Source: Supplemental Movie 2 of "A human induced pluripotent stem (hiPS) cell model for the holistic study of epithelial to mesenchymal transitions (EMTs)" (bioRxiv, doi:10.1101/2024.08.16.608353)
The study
The authors grow human iPS cells (WTC-11 line) either as flat 2D colonies or as 3D lumenoids (hollow spheres, one cell layer thick, apical side facing the lumen and basal side facing out). They induce EMT with the GSK3β inhibitor CHIR99021, which activates Wnt signalling, in medium with dilute Matrigel, and follow the cells by live 3D imaging.

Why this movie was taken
It is a close-up, at high time resolution, of cells and basement membrane in a pre-formed 3D lumenoid after EMT induction. Green is mEGFP-tagged histone H2B (nuclei). Magenta is a dye-conjugated human-specific anti-collagen IV antibody, which labels basement membrane made by the human cells and not the mouse-derived Matrigel. Single panel, one confocal Z-slice in XY near the middle of the lumenoid, spinning-disk microscope. Frames are 3 min apart; the printed clock (hh:mm after EMT induction) runs from 33:03 to 33:42. Scale bar 10 µm.

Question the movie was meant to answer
How do the positions and shapes of nuclei, and the basement membrane near them, behave over this period?

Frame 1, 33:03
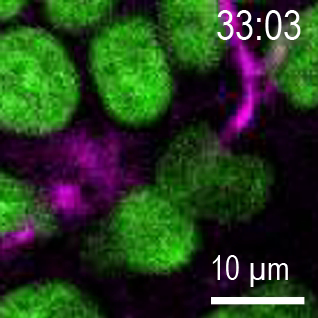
The lumenoid is a hollow, single-layered epithelium of human iPS cells, and at 33 h after CHIR it appears to be partway through EMT, with a discontinuous basement membrane and cells on both sides of it. Normally each cell faces the lumen apically and rests basally on a sheet of laminin and collagen IV, whose crosslinked network holds the epithelium together and acts as a barrier. CHIR blocks GSK3β, so β-catenin accumulates and drives Wnt target genes; in many systems this leads to loss of epithelial adhesion and polarity, motility and matrix remodelling.

Here the human collagen IV antibody marks a sharp, curved strand that ends abruptly, a short segment well away from it, and a diffuse patch with a bright clump between them. The sheet is probably breached or thinned there, although it could also tilt or leave this single optical plane. Large, smooth, oval H2B-labelled nuclei are packed on one side, probably the epithelium. More scattered nuclei lie beyond the strand and around the gap, probably in cells that have already left. Two nuclei near the strand's free end are dim, most likely because they sit partly out of focus.

The experiment now asks whether nuclei move or deform at such gaps, and whether the collagen IV yields, is displaced or is remodelled.

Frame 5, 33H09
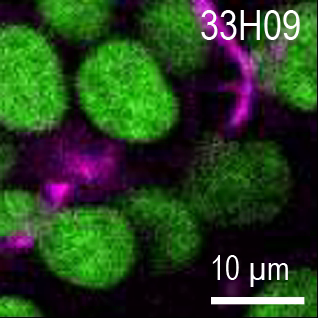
A cell at the gap between the bright collagen IV clump and the short segment is probably pushing its nucleus out through the basement membrane. At 33:03 nearly all the H2B signal there lies on the epithelial side, with only a faint rim past the gap. By 33:06 a rounded lobe about 6 µm wide emerges next to it, and by 33:09 that lobe is about 10 µm wide. The inner lobe, partly outside the field, has so far faded only slightly, and the two meet at a neck roughly 4–5 µm across. This fits one hourglass-shaped nucleus passing through, although a second nucleus rising into the plane could look similar.

The chromatin stays smooth, arguing against mitosis or apoptosis. In other migrating cells, actomyosin forces move the stiff nucleus through such constrictions; here they are not visible. The flanking collagen IV barely moves, suggesting passage through an existing opening rather than wholesale dissolution. The neighbouring outer nucleus dims, probably displaced out of plane, possibly by the newcomer.

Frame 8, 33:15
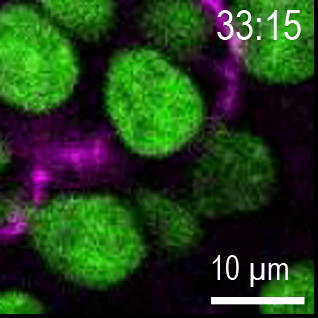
The cell at the gap has now brought most of its nucleus out through the basement membrane. The H2B lobe on the epithelial side loses about half its signal by 33:12 and is a faint remnant by 33:15. Outside, a dimmer rear lobe joins the bright front one at 33:12, and by 33:15 they form one smooth oval about 12 µm long. This loss inside as the outside grows favours a single nucleus squeezing through and rounding up over a second one rising into the plane, though one slice cannot exclude that.

At the gap, the collagen IV clump draws out a thin tail toward the short segment, but their bright cores stay about 6–7 µm apart. Clump, strand and epithelial nuclei all shift inward together by about 1.5 µm at 33:15, so most of the collagen's movement is motion of the whole tissue; local recoil as the nucleus clears is only a guess.

A second nucleus, in the epithelium, moves about 3 µm toward the wider break beside the long strand, or nearly 5 µm relative to the collagen IV, so this is its own movement. It remains oval and uncompressed, perhaps because this break is wide enough. The strand blurs and dims, from tilting or loosening.

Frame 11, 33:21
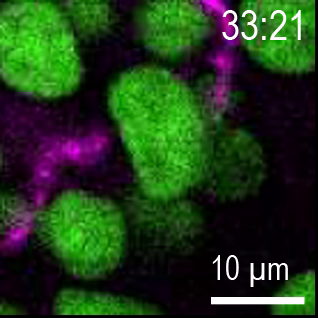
A second cell is now carrying its nucleus into the wider break, between the collagen IV clump and the long strand. The front of this nucleus advances about 3.5 µm relative to the collagen IV by 33:18 and about 2 µm more by 33:21. Clump, strand and epithelial nuclei meanwhile shift inward by more than 1 µm, and that makes its second step look smaller than it is. The rear follows more slowly, so the nucleus lengthens from about 12 to 14 µm and takes a mild pear shape with a narrower front.

It keeps a greatest width of about 9 µm and has no waist, while the break measures about 11–12 µm, so nothing in this plane shows it being squeezed. Pulling from ahead would fit: in cancer cells in hydrogel channels, a nucleus drawn out along its path is read as pulled from the front (PMC11338266). Crowding, or a tighter opening above or below, could also shape it.

The collagen IV edges hardly part, again suggesting use of an existing break. The strand is sharper at 33:18, so its earlier blur was probably tilt or focus rather than loosening.

The first nucleus becomes rounder and smaller in section, by relaxing or leaving the plane. The faint H2B signal left inside its gap persists, so it may belong to another nucleus. The dim outer nucleus beside the newcomer shrinks, probably displaced.

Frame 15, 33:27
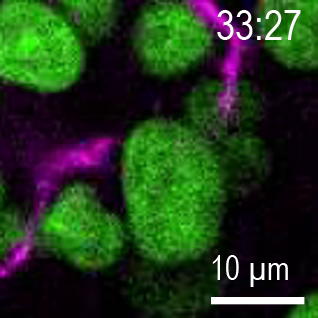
The second cell now drives most of its nucleus through the wider break, with the rear catching up. Relative to the collagen IV, the front advances about 3 µm in each 3 min step, while the rear speeds up from about 1.5 to over 3 µm, ending near the line of the torn edges. The nucleus reaches its greatest length, 15–16 µm, at 33:24, and by 33:27 its front fills out into a blunt oval about 10–11 µm wide.

It shows no waist at the torn edges, and its section never becomes narrower than before entry, so it passes with modest elongation rather than a squeeze. The break stays about 11–12 µm wide, slightly more than the nucleus, while the collagen IV clump tapers toward it. Actomyosin pushing from behind or pulling from ahead could drive this; neither is visible. Faint nuclei ahead shift outward, consistent with being pushed.

At the first cell's gap, thin collagen IV now nearly bridges the sheet, probably by recoil or tilt, since new deposition seems too slow. That cell's nucleus grows an inward-pointing bulge, perhaps from crowding by the newcomer. A dim nucleus straddling the strand's free end probably lies above or below this plane.

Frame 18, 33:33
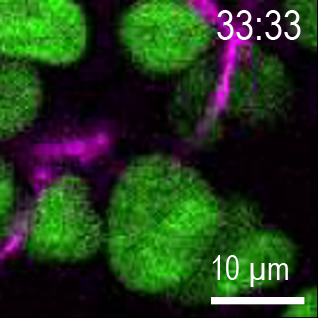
The second cell has now carried its whole nucleus through the wider break. Front and rear still move out together by about 3 µm relative to the collagen IV by 33:30, as fast as before, and slow to about 1 µm only by 33:33, leaving the rear about 2 µm beyond the torn collagen IV edges. The nucleus shortens and widens to about 12 µm, and its H2B signal becomes dimmer than when it entered. A nucleus still in the epithelium does not dim, so this is probably not bleaching; the second nucleus may be spreading or shifting out of the plane.

Behind it, the tip of the strand extends and curves across the break, with a faint trail reaching the nuclear rear, narrowing the break from about 11 to 9 µm. The sheet may have been deflected and be springing back, though collagen IV dragged by the cell or a tilting flap could look similar.

The first nucleus shifts 1–2 µm away and narrows, consistent with crowding by the newcomer. Beside the front, another nucleus brightens, perhaps pushed aside into this plane. No nucleus has followed into the vacated epithelial space. The dim nucleus at the strand now forms two lobes separated by sharp collagen IV, so it may be two nuclei.

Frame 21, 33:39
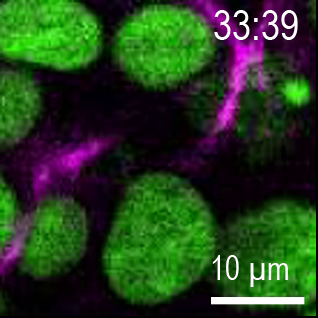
The second cell has cleared the wider break, and its escape is nearly over. Its nucleus moves only about 1–2 µm further out by 33:36, then almost stops. Epithelial nuclei, the first nucleus and the collagen IV clump shift similarly, so this looks mostly like tissue drift or rocking, with little migration of its own. The nucleus stays about 12 µm wide and oval, as expected without confinement.

Faint collagen IV now reaches from the strand across the break behind it, leaving about 6 µm unlabelled. This supports recoil or a dragged flap over new deposition. No nucleus has refilled the space.

The first nucleus loses its inward bulge, narrows and separates from the newcomer, so crowding has eased. Ahead, a nucleus broadens beyond 10 µm within 6 min, probably by entering the plane.

Outside the strand, which now appears forked, a faint H2B patch becomes a compact spot about 3 µm wide by 33:39. It could be condensed apoptotic chromatin, a fragment or mitotic chromatin entering the plane; one slice cannot tell.

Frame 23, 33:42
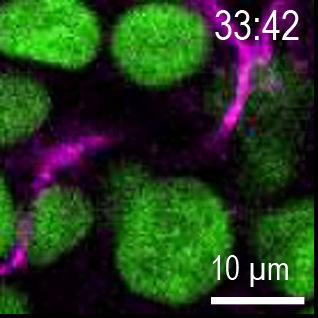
The second cell stays outside the basement membrane, its nucleus sliding about 1.5 µm sideways along the outer face with little further outward movement. This fits a cell settling among its neighbours, although the first nucleus also shifts 1–2 µm, so tissue drift may contribute. A dimmer lobe about 4 µm wide now appears at its rear, facing the break. It is probably an out-of-plane part of this nucleus, or another nucleus beneath it; one slice cannot tell whether another cell is following.

The faint collagen IV trail across the break partly recedes: the unlabelled stretch widens slightly, from about 7 to 8–9 µm, and the bright edges now stand about 11 µm apart. A trail that comes and goes within minutes could be a flap tilting through the plane as easily as a recoiling sheet, and the break has not resealed.

The nucleus beside the newcomer draws back, opening a space of about 3 µm, so the two are no longer tightly apposed. The compact H2B spot vanishes, probably by leaving the plane, so its identity stays unresolved, while a dim nucleus appears outside the strand's tip.

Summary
The lumenoid epithelium rests on a basement membrane whose crosslinked collagen IV normally keeps cells in their layer. CHIR activates Wnt signalling, which in many systems weakens adhesion and promotes motility. At 33:03 the collagen IV sheet is already discontinuous in this plane, with nuclei on both sides. From 33:06 to 33:15 one cell probably squeezes its nucleus out through a narrow gap, first as two lobes joined by a neck of about 4–5 µm and then as a smooth oval outside. A second cell uses the neighbouring break, 11–12 µm wide and wider than its nucleus. This nucleus approaches by 33:15, advances about 2–3.5 µm per 3 min relative to the collagen IV until 33:30, elongates modestly to about 15 µm without a waist, lies wholly outside by 33:33, then rounds up and nearly stops. The force is unlabelled; actomyosin is likely. The collagen IV edges bend and shift modestly. The wider break remains open at 33:42, and no nucleus has refilled the space just inside it.

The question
Nuclei move from the epithelial to the outer side through breaks in the collagen IV. The second nucleus shows this most clearly: inside at 33:15, in the break at 33:27, outside from 33:33. It passes with little deformation: it lengthens and rounds again, but never becomes narrower than before entry, as expected for a hole larger than the nucleus. In a companion movie from about 30 h, a nucleus passing a narrow hole is instead pinched to a neck about a third of its greatest width. The first crossing here (33:03–33:15) resembles that, but is less certain, because a second nucleus rising into the plane could mimic it. The basement membrane bends and shifts but neither dissolves wholesale nor lastingly reseals the wider break. One slice cannot show the full shape of the openings, nor how they formed, since they predate the movie.

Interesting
First, the two crossings may contrast a tight gap with a roomy one. The second nucleus moves without a clear stall and lengthens although it has room, which could mean it is pulled from ahead; in cancer cells, nuclear elongation in channels wider than the nucleus is read that way (PMC11338266). I am fairly sure of the shapes in this plane, not of the cause. Test it with 3D tracking of gap and nuclear width, myosin reporters, and disrupting the link between nucleus and cytoskeleton.

Second, two cells appear to exit through neighbouring breaks within 30 min. Ready-made holes may act as shared exit sites, as immune cells use pre-existing weak spots in zebrafish skin (PMC6581915), or leaving cells may loosen their neighbours. With two events, one uncertain, this is a guess. Exit may not be final either: in another companion movie a nucleus crosses repeatedly. Map exits and returns against gaps across whole lumenoids, and ablate the sheet locally to see whether exits follow.

Third, the collagen IV edges flex, and a faint trail behind the second cell comes and partly goes (33:33–33:42). This suggests hinged flaps or drag by the cell, but tilt through the plane is equally plausible. Fast volumetric imaging, photobleached marks on the sheet and protease inhibition before and after gaps form would separate movement, new deposition and degradation.

